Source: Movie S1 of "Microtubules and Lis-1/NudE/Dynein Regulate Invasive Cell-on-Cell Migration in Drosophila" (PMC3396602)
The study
The authors image living, cultured Drosophila egg chambers and use drugs, mutants and RNAi to ask what microtubules and their regulators do when border cells migrate. Border cells are a group of about 8 cells from the anterior follicular epithelium, with two polar cells inside the cluster; they invade between germ-line nurse cells and move towards the oocyte.

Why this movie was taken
It is part of the basic description of dynamic microtubules in untreated border cells. EB1-GFP, expressed from a ubiquitin promoter, marks growing microtubule plus ends, seen as bright dots (comets). One greyscale panel shows a single confocal section of a cluster starting migration but not yet detached. By the paper's convention anterior is left and migration is to the right. Frames are 0.6 s apart; the printed clock runs from 0.0 to 10.2 s. No scale bar is visible in the frames supplied. A dotted yellow box appears in the first frame; the caption does not explain it.

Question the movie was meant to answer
In which directions, if any is preferred, do growing microtubule ends move within border cells?

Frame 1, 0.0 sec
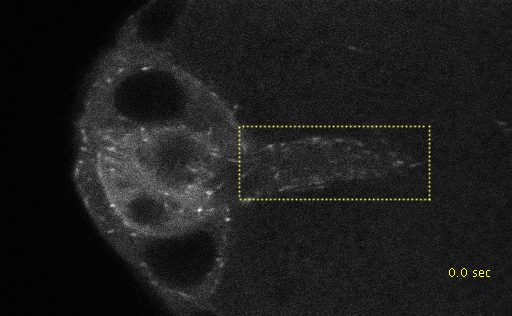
A border cell cluster is leaving the anterior follicular epithelium. One long, tapering protrusion already extends between the nurse cells toward the oocyte, while the cell bodies remain at the anterior tip, consistent with a cluster that has not yet detached. From other work, border cells follow growth-factor cues read by the receptors PVR and EGFR, and Rac-driven actin assembly pushes out the leading protrusion. What microtubules contribute is less clear.

EB1 binds the freshly polymerised, GTP-rich cap of a microtubule and leaves as that lattice ages, so each EB1-GFP comet reports an end that is growing now. Unbound EB1-GFP fills the cytoplasm and is largely excluded from nuclei, which appear as dark ovals.

Microtubules are growing throughout the cluster. Comets dot the cell bodies and cortex, and line both flanks of the protrusion nearly to its tip, many elongated along its length. The plus ends there therefore probably lie on microtubules running parallel to the protrusion's axis. The surrounding nurse cell cytoplasm shows only a few comets in this section.

A still image gives alignment but not polarity: these ends could be growing toward the tip, back toward the cell body, or both. Following individual comets over the next ten seconds should distinguish these.

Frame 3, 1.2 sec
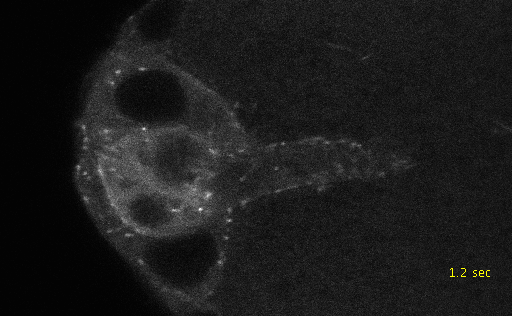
Microtubule ends are growing within the protrusion while the protrusion itself barely changes: the tip and flanks keep their outline over 1.2 seconds, but individual EB1 comets shift, fade or appear. Plus-end growth is therefore much faster than any shape change here.

Direction is only partly readable. On one flank near the base, a comet steps back toward the cell bodies in both intervals, probably marking a microtubule whose plus end faces rearward. Most other comets on the flanks and near the tip move too little, or lie too close together, to match confidently, so tipward growth is not excluded.

The longest steps are in a nurse cell, where a comet advances toward the anterior with a fading tail behind it, as expected when EB1 leaves aging lattice. It covers about four times the distance per interval of the protrusion comet, so growth alone may not explain it. Other work shows cortical dynein moving whole microtubules in nurse cells (PMC8896832), and such transport could add to growth here.

Some bright spots in the cell bodies stay put. These could be ends growing through the section or EB1 held at centrosomes, so not every dot is a travelling comet.

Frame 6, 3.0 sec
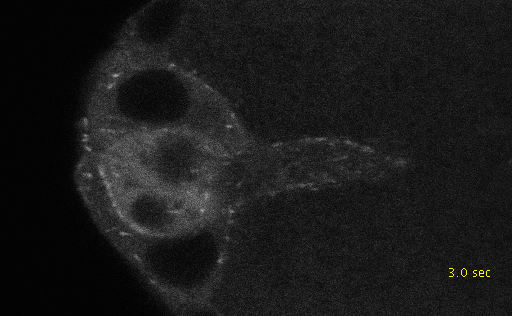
Microtubules in the protrusion keep growing while it neither extends nor retracts noticeably, so its resident microtubules are turning over at their plus ends rather than forming a static scaffold.

Growth runs both ways, with opposite directions on the two flanks. The comet at the protrusion's base continues toward the cell bodies through 3.0 s, and a second comet farther along that flank also steps rearward, supporting the earlier track. On the opposite flank, the most distal comet advances step by step toward the tip, covering about 5% of the protrusion's length between 1.2 and 3.0 s, far more than the cluster's drift. Several comets inside the protrusion now look like streaks along its axis, which fits lengthwise microtubules but does not give polarity.

In the cell bodies, the stationary spots behave differently. The one beneath the largest nucleus is nearly gone by 3.0 s, favouring an end that left the section or stopped growing over a stable centrosomal pool. The one beside the lower small nucleus dims but persists, so its identity stays open. The nurse cell comets also vanish; slight overall dimming, from bleaching or focus, could contribute.

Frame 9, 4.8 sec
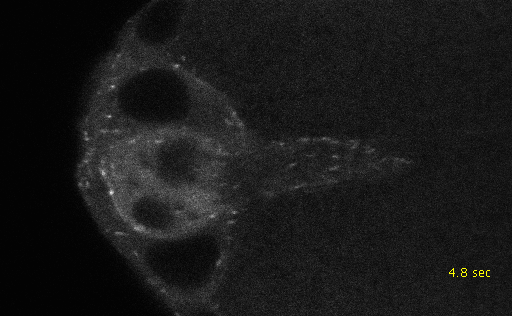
Microtubule ends keep growing throughout the cluster with no single direction. In a cell body, an EB1 comet beside the central nucleus moves anteriorly, away from the protrusion, between 3.6 and 4.8 s. Along the curved edge of the brighter cells, EB1 foci strengthen and separate ends run in opposite directions: one near the anterior end creeps posteriorly along the boundary, while one beneath the lower nucleus moves anteriorly, against a small posterior drift of the cluster. Both stay on the edge, so these plus ends probably follow the cortex rather than running into it.

In the protrusion, discrete comets appear in the interior by 4.2–4.8 s, so growth is not confined to its flanks. The flanks keep opposite directions. On one, the distal comet continues toward the tip through 4.8 s and another nearer the base advances the same way, both beyond the drift. On the other, two comets in the half nearer the base move rearward. A lengthwise streak at the tip also reaches a little farther by 4.8 s, but too little to judge.

The spot beside the lower small nucleus has nearly faded, making a stable centrosomal pool less likely there. The protrusion's outline hardly changes.

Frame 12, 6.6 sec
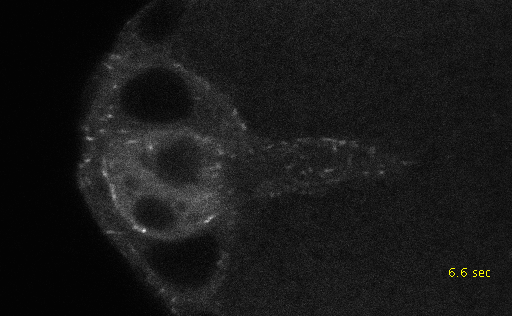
Microtubules are growing in opposing directions, even along a single cell border. At the curved edge of the brighter cells, the comet toward its anterior end keeps moving posteriorly along the edge. At the far end of the same edge, another lengthens into a streak and moves anteriorly between 5.4 and 6.6 s, against the cluster's slight posterior drift. Between them, beneath the lower nucleus, a new focus brightens just behind the earlier one but then moves hardly more than the drift. The two opposed tracks strengthen the idea that growing ends follow the cortex, probably bending along it or being guided by it.

In the protrusion, two interior comets shift steadily toward the cell bodies, also against that drift, good evidence for rearward growth. Another appears to cross from the interior to one flank by 6.6 s, so not every microtubule there runs lengthwise. Along that same flank, comets near the base and in the distal half advance toward the tip by more than the drift, so tipward growth continues there. The tip streak fades without a clear advance, so that end may have paused or left the section. The protrusion's outline holds: its microtubules are remodelling without visible extension.

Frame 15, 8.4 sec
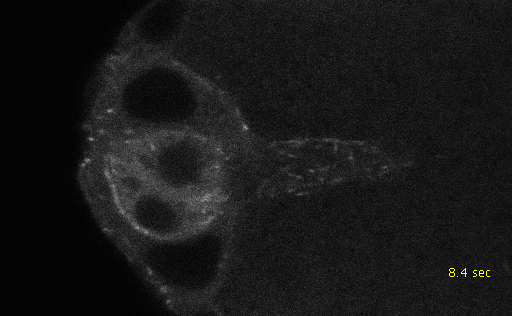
Microtubule ends are growing both ways in the protrusion, while some ends at the cell edges have stopped advancing. About midway along one flank, one EB1 comet moves steadily back toward the cell bodies from 7.2 to 8.4 s, covering about 5% of the protrusion's length against the cluster's posterior drift. This is among the better evidence for a rearward-facing plus end. On the opposite flank, a comet nearer the base keeps advancing toward the tip by several times the local drift, and the most distal comets merge into a nearly continuous line whose front also moves tipward. Tipward growth on that flank is therefore as well supported as rearward growth on the other.

At the curved border, the comet beneath the lower nucleus moves only with the drift and dims, so that end has probably paused or begun to shrink, since EB1 leaves when growth stops. Its posterior neighbour also fades after little further anterior travel. A focus where the upper cell meets the protrusion stays bright and in place. One beside the central nucleus also holds its place while dimming slowly; it could be a centrosome. The protrusion's outline is unchanged.

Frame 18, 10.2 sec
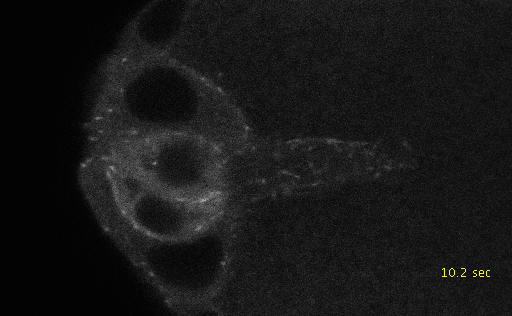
Microtubule growth is now most concentrated along the border between the two brightest cells. A focus there intensifies by 9.6 s while creeping slightly anteriorly, and by 10.2 s EB1 forms a broken line along that border. Several ends are probably growing along it, though overlapping signals leave their polarity mostly unreadable.

The focus beside the central nucleus fades, and another appears abruptly farther along the nuclear edge. This weakens my centrosome suggestion: ends entering and leaving the section, or starting and stopping growth, fit better. The focus at the upper cell–protrusion junction also dims in place.

In the protrusion, EB1 foci appear near the tip by 9.6 s and an oblique streak persists inside, but neither yields a convincing direction. Its length hardly changes. Over the whole 10 s, its growing ends are oppositely oriented but not randomly mixed. One flank shows tipward growth along most of its length. The other shows rearward growth in the half nearer the cell bodies and weak tipward movement farther out. Readable interior tracks mostly run rearward. Crowding and the single section still prevent counting an overall preference for the protrusion.

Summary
Border cells at the start of migration keep growing microtubules throughout their cell bodies and in a long protrusion between the nurse cells. EB1-GFP marks each end only while it grows, so comets that appear, shift and fade between 0.0 and 10.2 s report turnover at plus ends. The protrusion keeps its overall form, so its microtubules remodel without visible extension. That is expected here: in the study's control movie of a detaching cluster, the extension changes over minutes.

Comets line its flanks from the start, mostly along its axis, and show clearly in its interior by 4.8 s. One flank carries ends growing toward the tip; the other, in the half nearer the cell bodies, carries ends growing back. In the cell bodies, a comet runs anteriorly beside the central nucleus at 3.6–4.8 s, and comets on one curved border move in opposite directions by 6.6 s. By 10.2 s EB1 forms a broken line between the two brightest cells.

Actin probably drives protrusion: border cell protrusions need the WAVE complex and Arp3 (PMC9556596). Microtubules could support transport, shape or signalling there, but this movie does not test their function.

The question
Growing ends have a preferred axis in the protrusion, lengthwise, but no single preferred direction. Tipward and rearward growth are both well supported and occupy different places. On one flank, a distal comet advances at 1.2–4.8 s, and one nearer the base moves tipward through most of the movie, covering about a tenth of the protrusion's length beyond local drift. On the other, comets near the base move back at 0.0–4.2 s and one midway along does so at 7.2–8.4 s; its distal half shows weak tipward movement. Interior comets move back at 4.2–7.2 s. In the cell bodies, opposed growth on one border at 3.6–6.6 s also argues against one uniform polarity. Crowding, 0.6 s sampling and a single section leave too few separable tracks for a reliable count, so a modest overall bias either way remains possible.

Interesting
1. Two adjoining, enclosed cells carry more EB1-GFP than their neighbours throughout, about twice as much as the upper cell. They are probably the polar cells, which lie at the cluster's centre (PMC12697985); then the curved-border tracks may not represent migratory border cells. The brightness is clear, the identity less sure. A polar cell marker such as Fasciclin III, with a second ubiquitin-driven reporter, would separate EB1 enrichment from general expression or depth.

2. EB1 collects along the border between these two cells by 10.2 s. Junctions could guide or capture plus ends, or a bundle could simply enter the section. The line is clear, its cause uncertain. Fast volumetric imaging with E-cadherin, then E-cadherin knockdown, would test this.

3. All the cluster's nuclei shift posteriorly over 10 s, the largest by about 15% of its length, while the protrusion tip gains no ground. The egg chamber's anterior edge shifts the same way and nuclear profiles enlarge, so tissue movement or tilt through the section is likelier than cell bodies moving into the protrusion. Longer volumetric imaging with nuclear and membrane markers, using nurse cells as reference, would confirm this.

